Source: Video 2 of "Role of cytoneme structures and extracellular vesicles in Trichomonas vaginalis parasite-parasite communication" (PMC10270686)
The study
The authors ask whether different strains of the flagellated, single-celled human parasite T. vaginalis communicate with each other, and whether this affects their surface protrusions, their shape and their attachment to host cells. They use light and electron microscopy, co-cultures and binding assays.

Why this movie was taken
It accompanies the host-cell attachment experiments. Parasites of CDC1132, a highly adherent strain, are filmed live with BPH-1 cells, a human prostate epithelial line. It is a single greyscale transmitted-light view; no fluorescent marker is evident and no drug or genetic change is stated. The frames do not label which cells are parasites and which are host cells. The paper describes T. vaginalis as changing between a flagellated free-swimming form and an amoeboid adherent form. The printed clock, read as minutes:seconds, runs from 00:01 to 01:22. Scale bar 20 µm. A white arrow was added by the authors in at least the last frame.

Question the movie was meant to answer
What do the surfaces of the parasites and the host cells do when they are close together, and how do they change over time?

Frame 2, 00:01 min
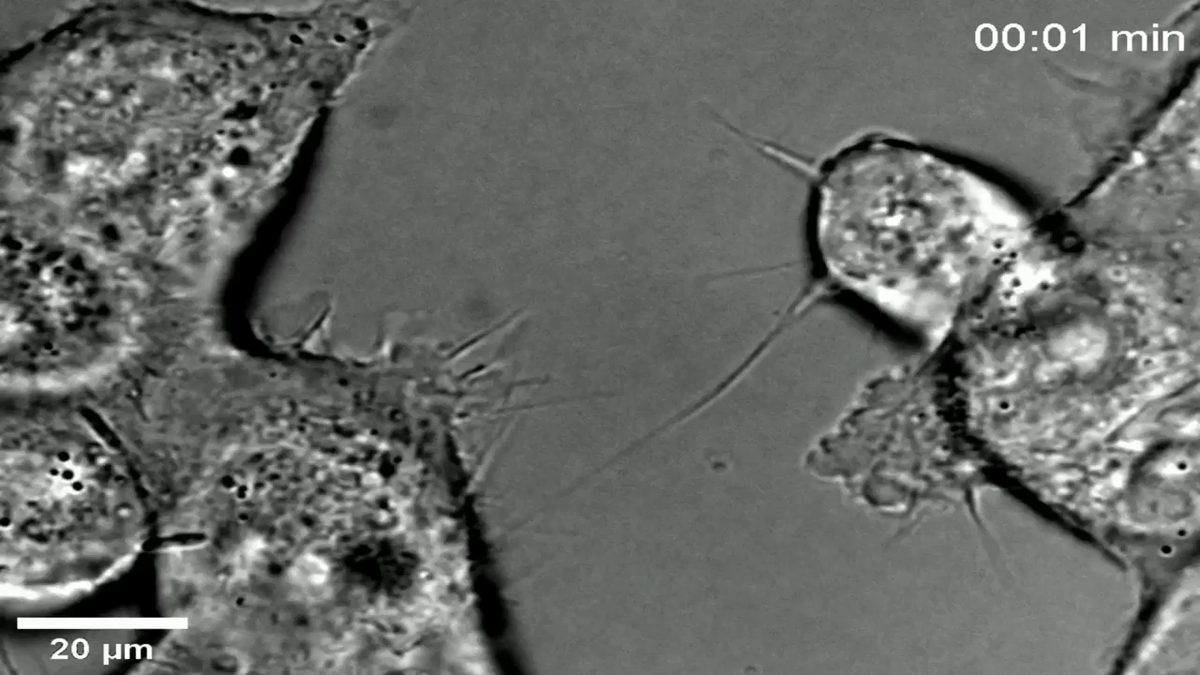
This system pairs a parasite that feeds and persists by gripping epithelium with the prostate cells it grips. From other work, *T. vaginalis* swims with flagella, can flatten into an actin-driven amoeboid form on contact, and sends cytonemes longer than 20 µm that link parasites and host cells (PMC12500116); epithelial cells such as BPH-1 extend filopodia and lamellipodia of their own. The experiment asks which surfaces reach out when the two are close, and whether those extensions probe, touch or persist.

At the start, the cells are already adherent and their edges are active. Large, granular, spread cells on both sides of an open gap are probably BPH-1. A compact cell about 20 µm across presses against the right-hand group and sends thin processes into the gap. The longest reaches at least 30 µm and fades toward the opposite group, where a very faint segment continues almost in line with it to the edge; the facing corner there bears a tuft of shorter spikes. That length and straightness suit filopodia, cytoneme-like extensions or retraction fibres better than flagella. Below the compact cell, a thin, ruffled lobe with fine spikes spreads over the substrate, which could be an amoeboid parasite or a host lamella.

The compact cell is larger than the usual trichomonad, but flagellated parasites filmed in the same study are at least as large by their own scale bar, so size does not settle its identity. One frame cannot show whether any process is growing, retracting or making contact.

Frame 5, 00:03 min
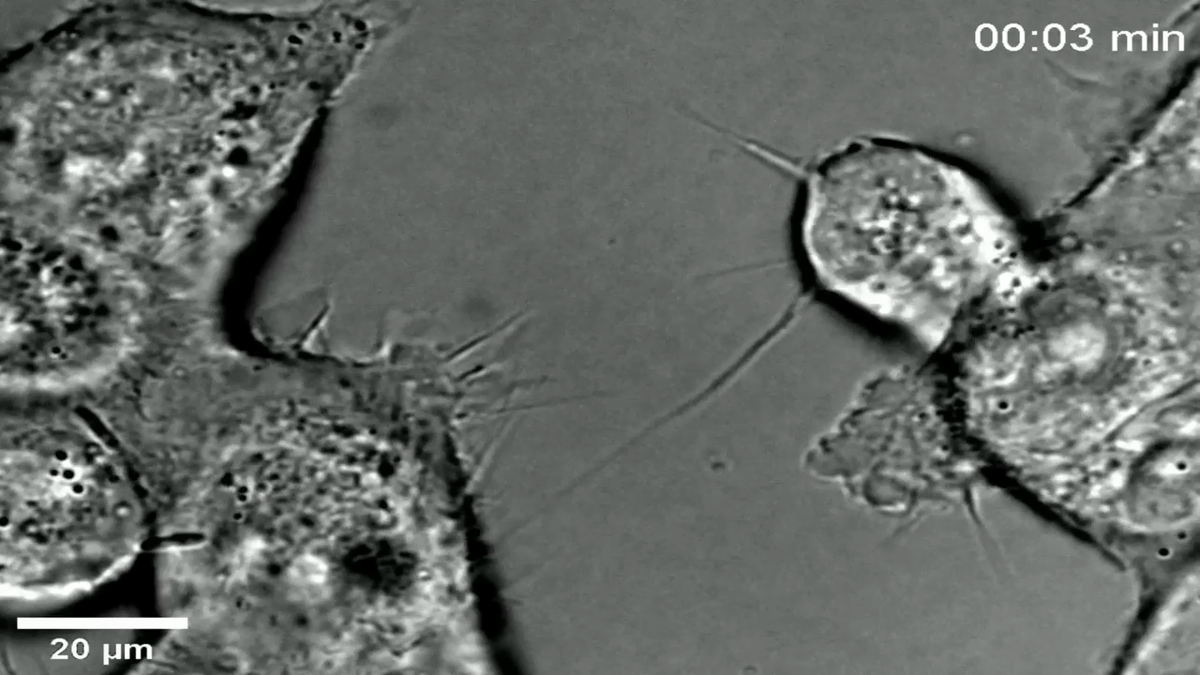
The compact cell shifts toward the gap while staying joined to the right-hand group. Its free edge advances about 2 µm, its granules rearrange, and the shoulder where it meets its neighbour shifts the same way, so this is more than a local bulge of the membrane. Cortical actomyosin contraction pushing cytoplasm forward, or traction on its processes, could do this. If the clock is minutes:seconds, the speed is near 1 µm/s, quick for an epithelial cell crawling but possible for an amoeboid body or a brief shape change.

The upper process is carried forward with its base, tip included, so it is probably not anchored. The long lower process keeps its distal course while its base advances, so the visible span shortens slightly. That fits a filopodium or anchored tether better than a retraction fibre, which would lengthen behind a retreating edge.

The spikes on the opposite group and the ruffled lobe barely change, and no new contact across the gap is visible.

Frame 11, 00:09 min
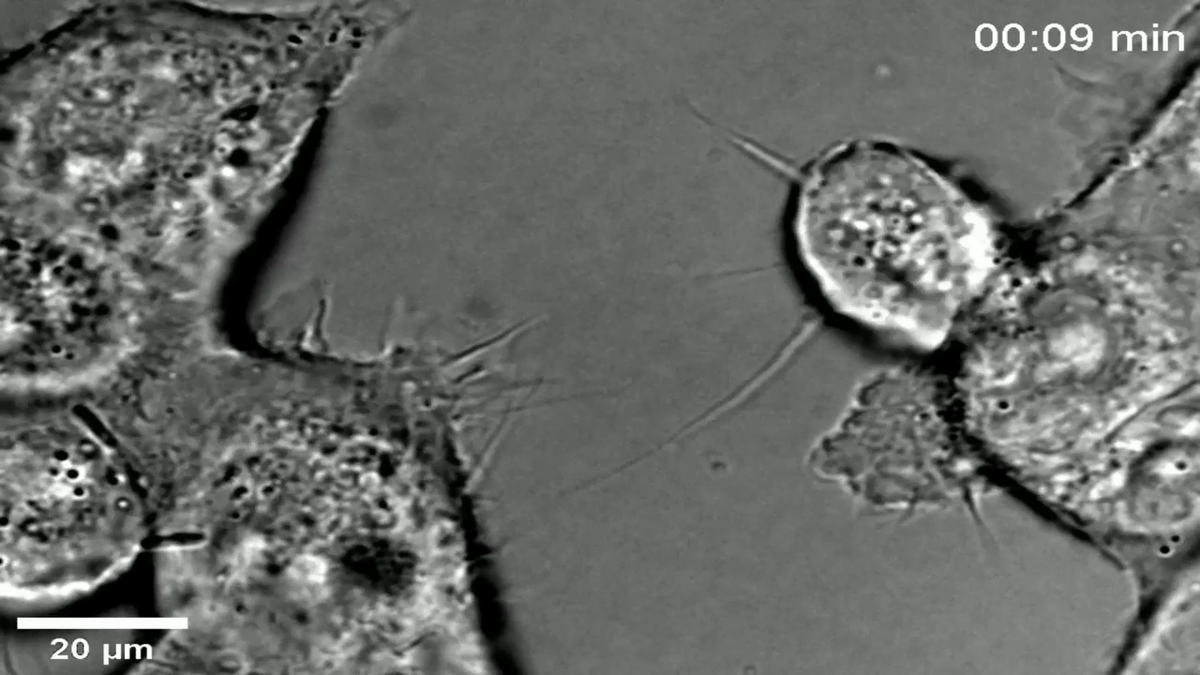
The compact cell is rounding up against its neighbour rather than continuing into the gap. Its free edge gains only about 1 µm in six seconds, so the earlier fast shift was not sustained. Meanwhile its lower flank, straight before and drawn to a corner where the long process begins, bulges into a smooth curve, and the shoulder next to the neighbour pulls in. Cortical actomyosin tension, with cytoplasm redistributed under it, would probably do this; the granules spread through what had been a clearer front, although a slight focus change could add to that.

The long process persists, but its base no longer draws out a corner: it looks thicker, meets the cell farther along its lower side, and its shaft bows slightly. This weakens the idea that a taut tether was pulling the cell forward. The faint segment that had continued its line to the opposite edge fades by about 00:09, leaving its visible end 8-10 µm short of that edge. A spike there may have withdrawn or left focus, so the earlier near-bridge was not a stable one.

The ruffled lobe reshapes its margin without a clear net advance, and the opposite group's spikes swing slightly, as probing filopodia can. No contact now bridges the gap.

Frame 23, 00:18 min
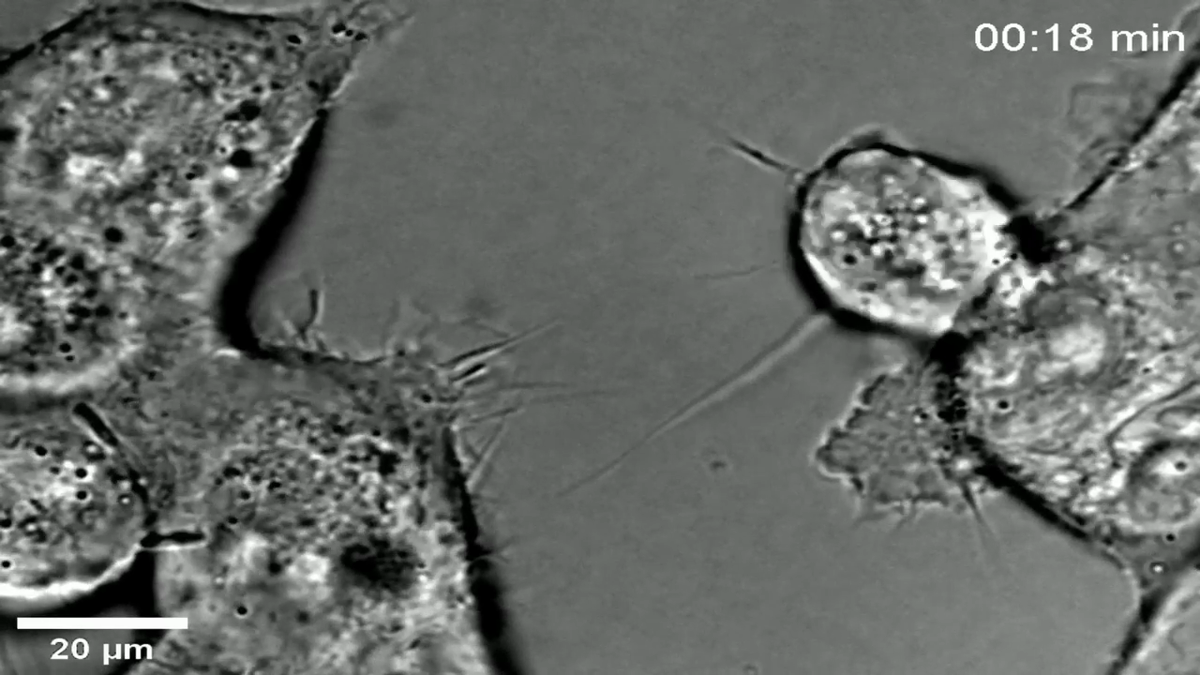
The compact cell is now redistributing its volume toward its neighbour rather than advancing or simply rounding up. Its gap-facing edge holds almost still until the last second, when it backs away by about 1 µm; its lower flank draws in by about 2 µm and its upper shoulder fills out against the right-hand group. The shoulder changes gradually, then the whole body skews abruptly with that final step. Cortical actomyosin tension squeezing cytoplasm toward the attached side would explain this, although a tilt of the cell on its contact is possible. The two cells stay joined throughout.

The long process loses its slight bow as the lower flank withdraws, while its distal course stays put. That fits a tip held on the substrate and slack being taken up, but it does not show active pulling. The upper process persists; its altered contrast is probably focus.

The ruffled lobe folds its margin into sharper notches without net spreading, as a lamella with unstable adhesion would. The opposite group's spikes shift only slightly, and none bridges the gap.

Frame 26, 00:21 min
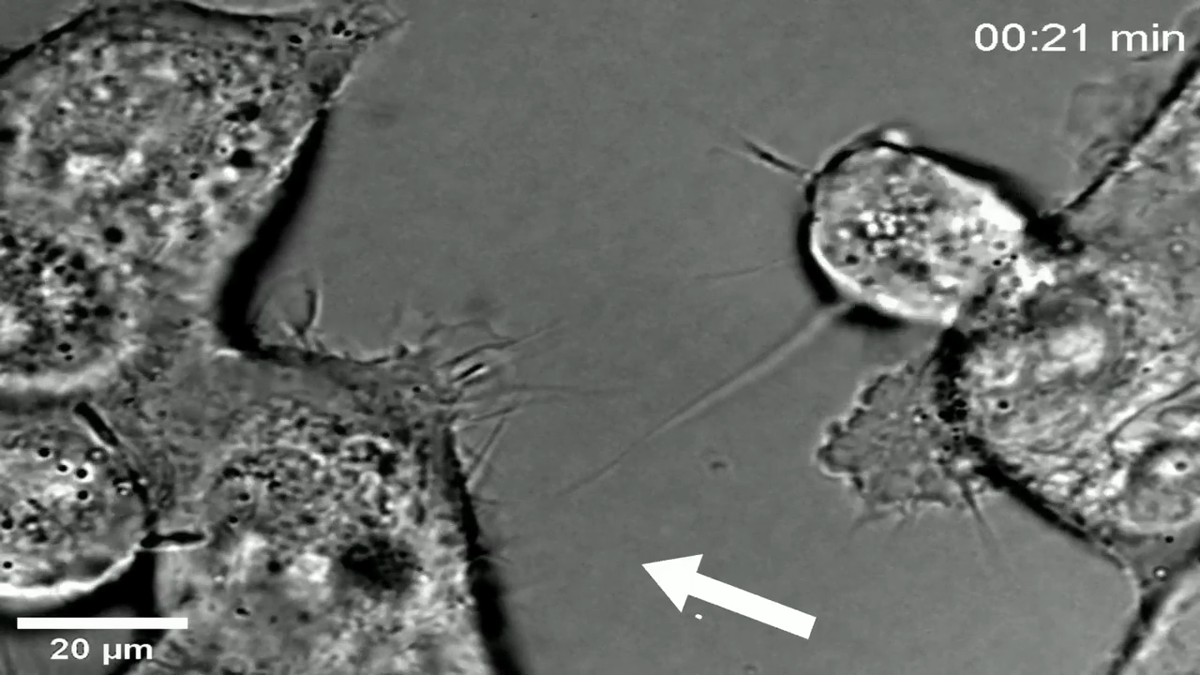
The compact cell is now pulling its free edge back from the gap. This continues the shift toward its neighbour: the gap-facing edge and lower flank withdraw about 1-2 µm, mostly within the first second, and then nearly hold. Cortical contraction, or a tilt on the attached side, could do this. A small bulge at its upper margin becomes more distinct, possibly a bleb raised by internal pressure.

The processes respond differently. The upper one travels back with the body, tip included, supporting a free tip. The long one keeps its distal course while its base retreats, so its visible span lengthens slightly, as an anchored, stretchable tether would. My earlier argument against a retraction fibre is therefore weaker: the process follows the cell edge both ways, and its origin remains open.

The ruffled lobe and the opposite group's spikes scarcely change. The authors' arrow now points across the gap toward the opposite group's edge, but no new contact is resolved there.

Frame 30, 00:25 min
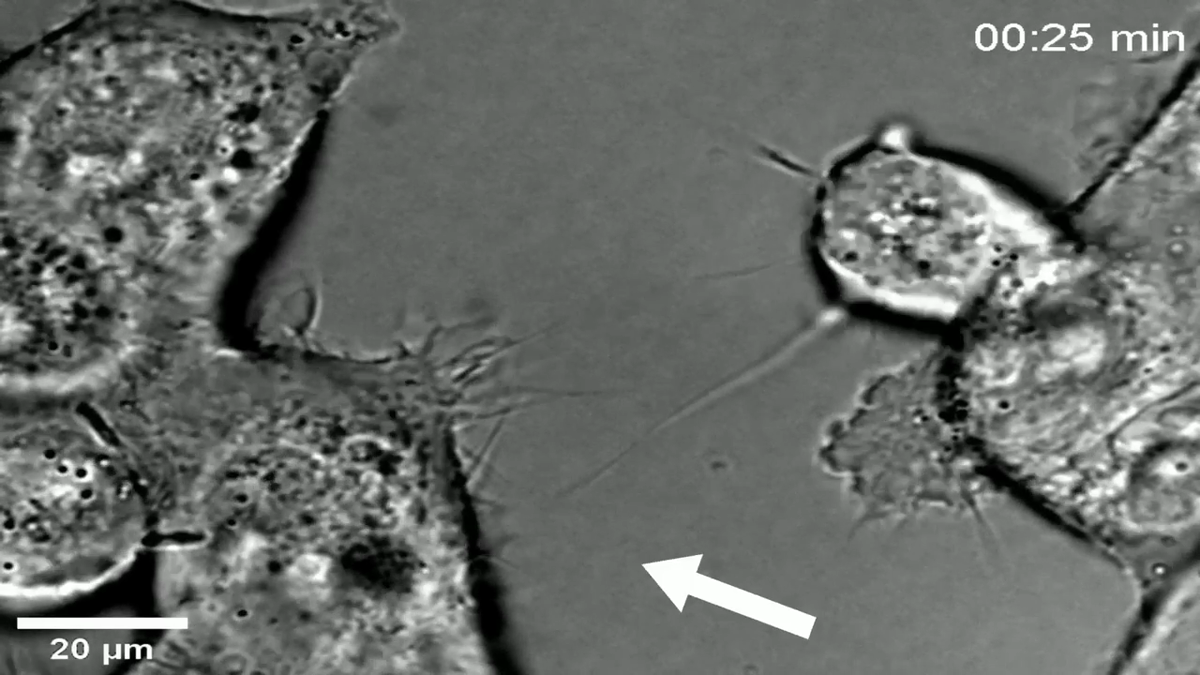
The compact cell is drawing its body farther from the gap, toward the neighbour it adheres to. Its bulge at the upper margin stands out progressively, then most of the body shift comes abruptly in the last second or two: the free edge withdraws about 1-2 µm, the shoulder slides a few micrometres along the right-hand group, and the granules rearrange. The neighbour's own granules hardly move, so this is not the whole group drifting. Cortical actomyosin contraction would probably raise pressure, pushing out a bleb while shifting cytoplasm toward the attached side; rolling on that contact remains possible.

The long process resists the withdrawal. Its distal course stays put, and a small bead now marks its base where the flank has pulled away, probably cytoplasm or membrane held in a tether under tension. This strengthens the case for an anchored process, possibly a retraction fibre. The upper process again travels with the body.

The opposite group's spikes rearrange slightly, the ruffled lobe barely changes, and no new contact crosses the gap.

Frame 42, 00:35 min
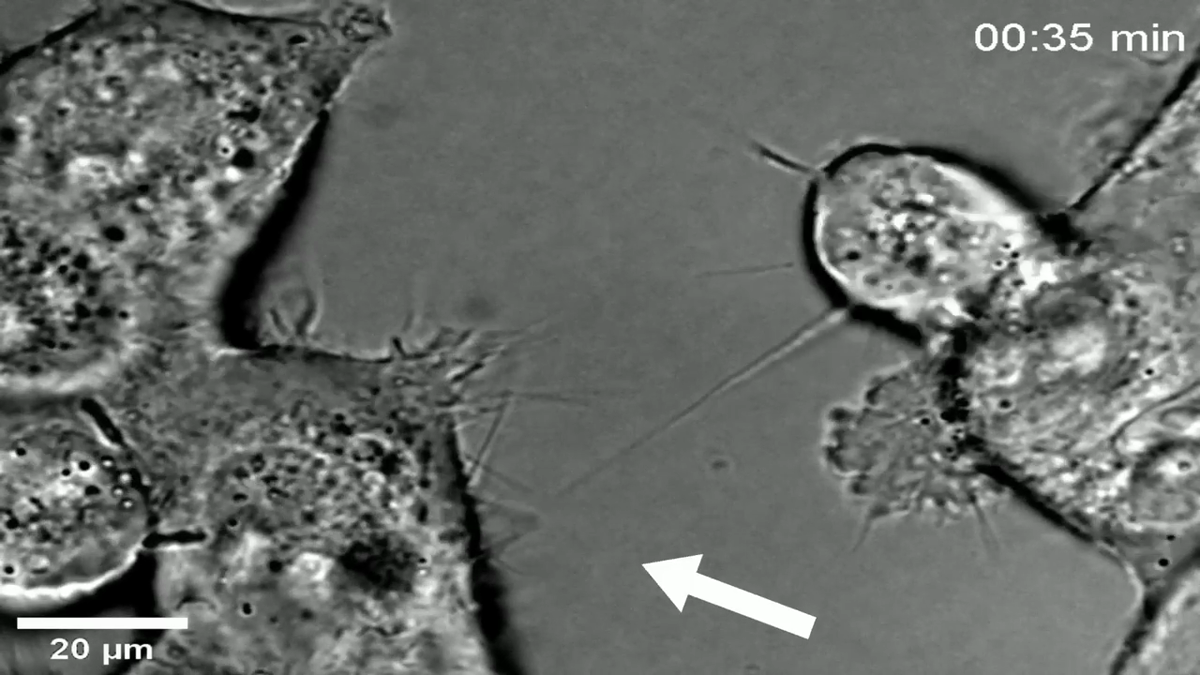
The cells across the gap are now the ones reaching out. Along the opposite group's facing edge, a thin spike and, below it, a pointed triangular protrusion each gradually extend about 3 µm, both toward the far end of the long process. Actin polymerising in filopodia and a small lamella probably drives this, although processes swinging into focus could contribute. The two sets of extensions now nearly meet, but touching or adhesion is not resolved, and which species owns each remains uncertain.

The compact cell hesitates rather than simply relaxing. Its free edge eases toward the gap by under 1 µm, draws back again to its most withdrawn position by about 00:30, and only around 00:35 regains roughly 0.7 µm. Its upper bulge vanishes by 00:28, as a bleb does when its membrane is drawn back in, and its lower flank fills out toward the contact with its neighbour, consistent with cytoplasm flowing back as cortical tension redistributes.

The bead at the long process's base merges into the body and the shaft straightens, while its distal end holds. This favours a still-anchored tether. The ruffled lobe only refolds its margin.

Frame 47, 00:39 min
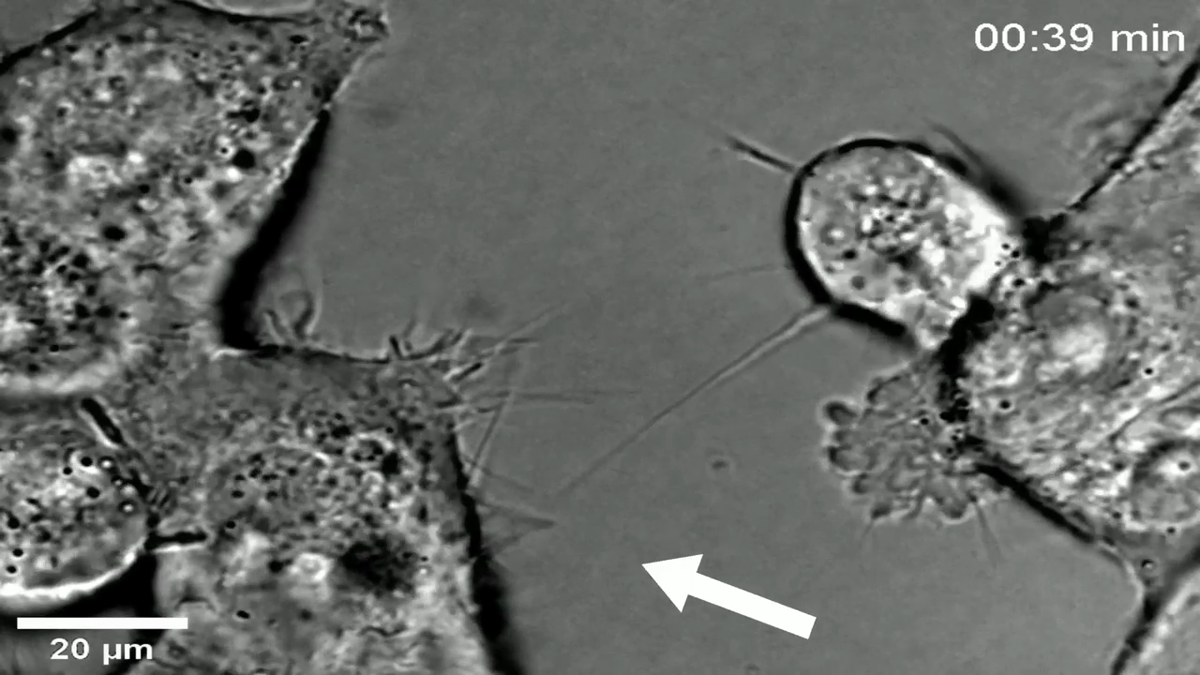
The compact cell is now swinging its body back over the gap, reversing the earlier withdrawal. Its free edge advances steadily by about 2 µm while its granules travel with it. Its rear draws off the neighbour, so a sharper cleft separates them from below and a small lobe of cytoplasm fills the lower corner. The neighbour's interior barely moves, so the compact cell is probably reshaping or pivoting on a contact that still holds, driven by shifting cortical tension; this to-and-fro resembles rocking more than migration.

The long process shortens slightly as its base advances, its far end fixed, as a still-anchored tether would. The upper process again rides forward with the body. A thin, curved filament appears beside the upper shoulder only at the end; with no trace of it before, it could be a flagellum swinging into view.

On the opposite group, growth is mainly in one place: the pointed protrusion near the tether's end narrows and extends by about 2 µm, consistent with continued filopodial growth, while the thin spike above it barely lengthens. They lie close to the long process, but attachment is unresolved. The ruffled lobe rounds its marginal folds without spreading.

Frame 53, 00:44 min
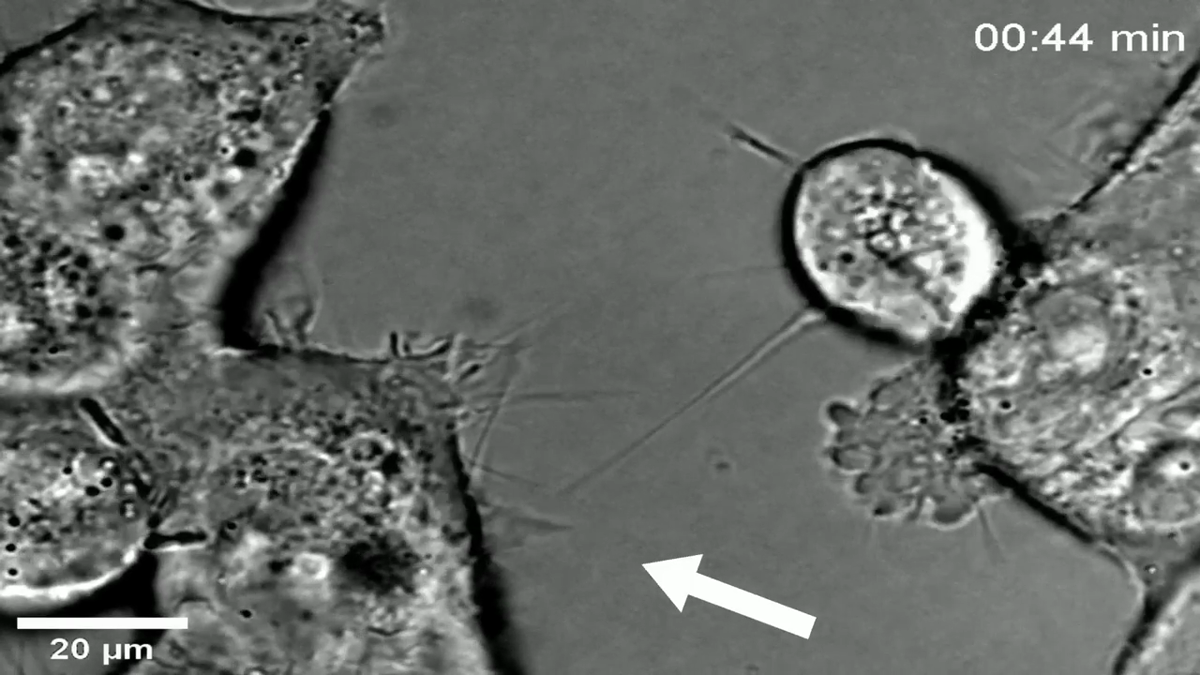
The compact cell is rounding up and narrowing its contact with the neighbour, and it briefly shows what look like flagella. Between about 00:39 and 00:42 the filament beside its upper shoulder opens into two soft-edged, splayed filaments several micrometres long that change position from one image to the next, then disappear. That speed suits beating flagella far better than filopodia, so this cell is probably a trichomonad, although one brief showing cannot exclude a swimming parasite passing behind it.

Over about five seconds its rear loses the tapered corner wedged against the right-hand group, the small lower lobe is drawn back, and the upper shoulder fills into a smooth curve, until a continuous rim outlines nearly the whole cell. Its free edge gains less than 1 µm, so this is mainly a change of shape. Cortical tension pulling in the spread margin would probably do this as adhesion is reduced, although a tilt that hides the contact is possible. The cells still abut, so detachment is not shown.

The long process keeps its base on the cell and its fixed far end. Across the gap, the pointed spike extends roughly another 2 µm, continuing its probable filopodial growth, and the thin one above it ends about 2 µm short of the tether. The ruffled lobe's margin swells into rounder knobs without spreading. No attachment across the gap is resolved.

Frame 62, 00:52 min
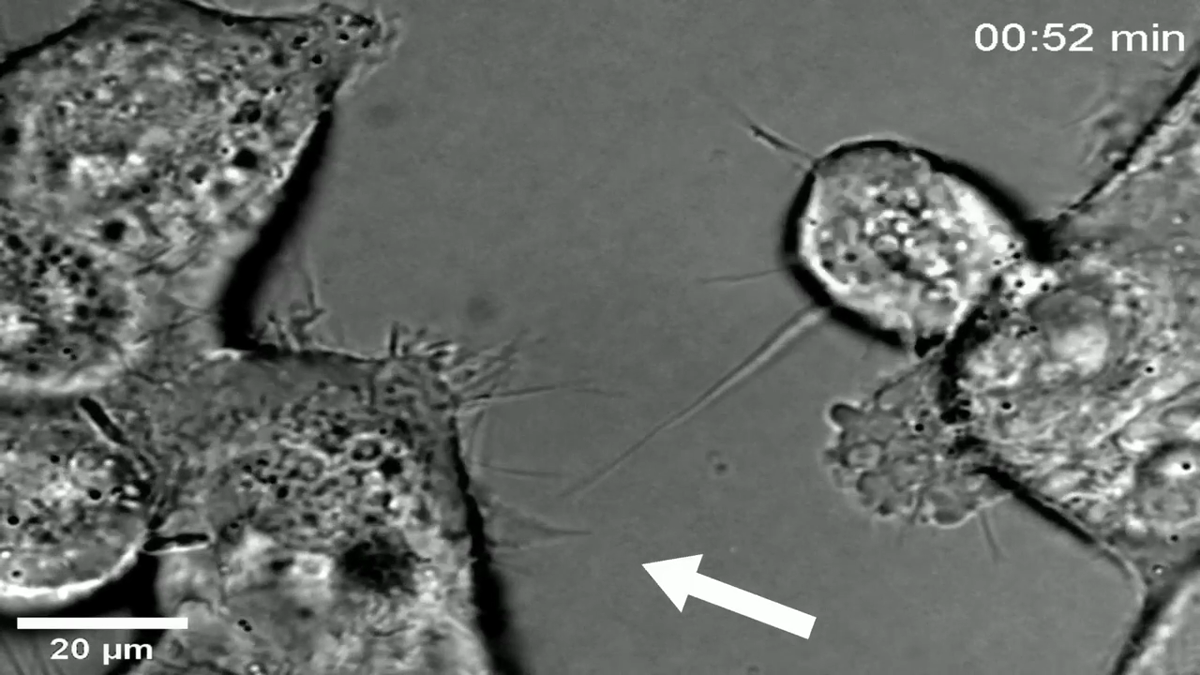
The compact cell reverses its rounding and broadens its junction with the neighbour again, so the narrowing at 00:44 was not a step towards detachment. It stays nearly round until about 00:49; then, within roughly two seconds, its upper shoulder stretches a few micrometres into a tapered corner against the right-hand group. The rim on that side breaks up, and granular cytoplasm appears at the junction, though which cell owns it is unclear. A contact that never let go, with cortical tension relaxing and cytoplasm flowing back towards it, probably explains this; a tilt could also expose more of the junction.

The upper process shifts with the body, while the long process keeps its far course almost fixed, again fitting a distal anchor. A short process on the gap-facing flank becomes clearer, perhaps only through focus.

Across the gap, the pointed spike extends about another 2 µm past the tether's end, consistent with filopodial growth, while its neighbours rearrange. The ruffled lobe's knobs flatten without spreading. Attachment across the gap remains unresolved.

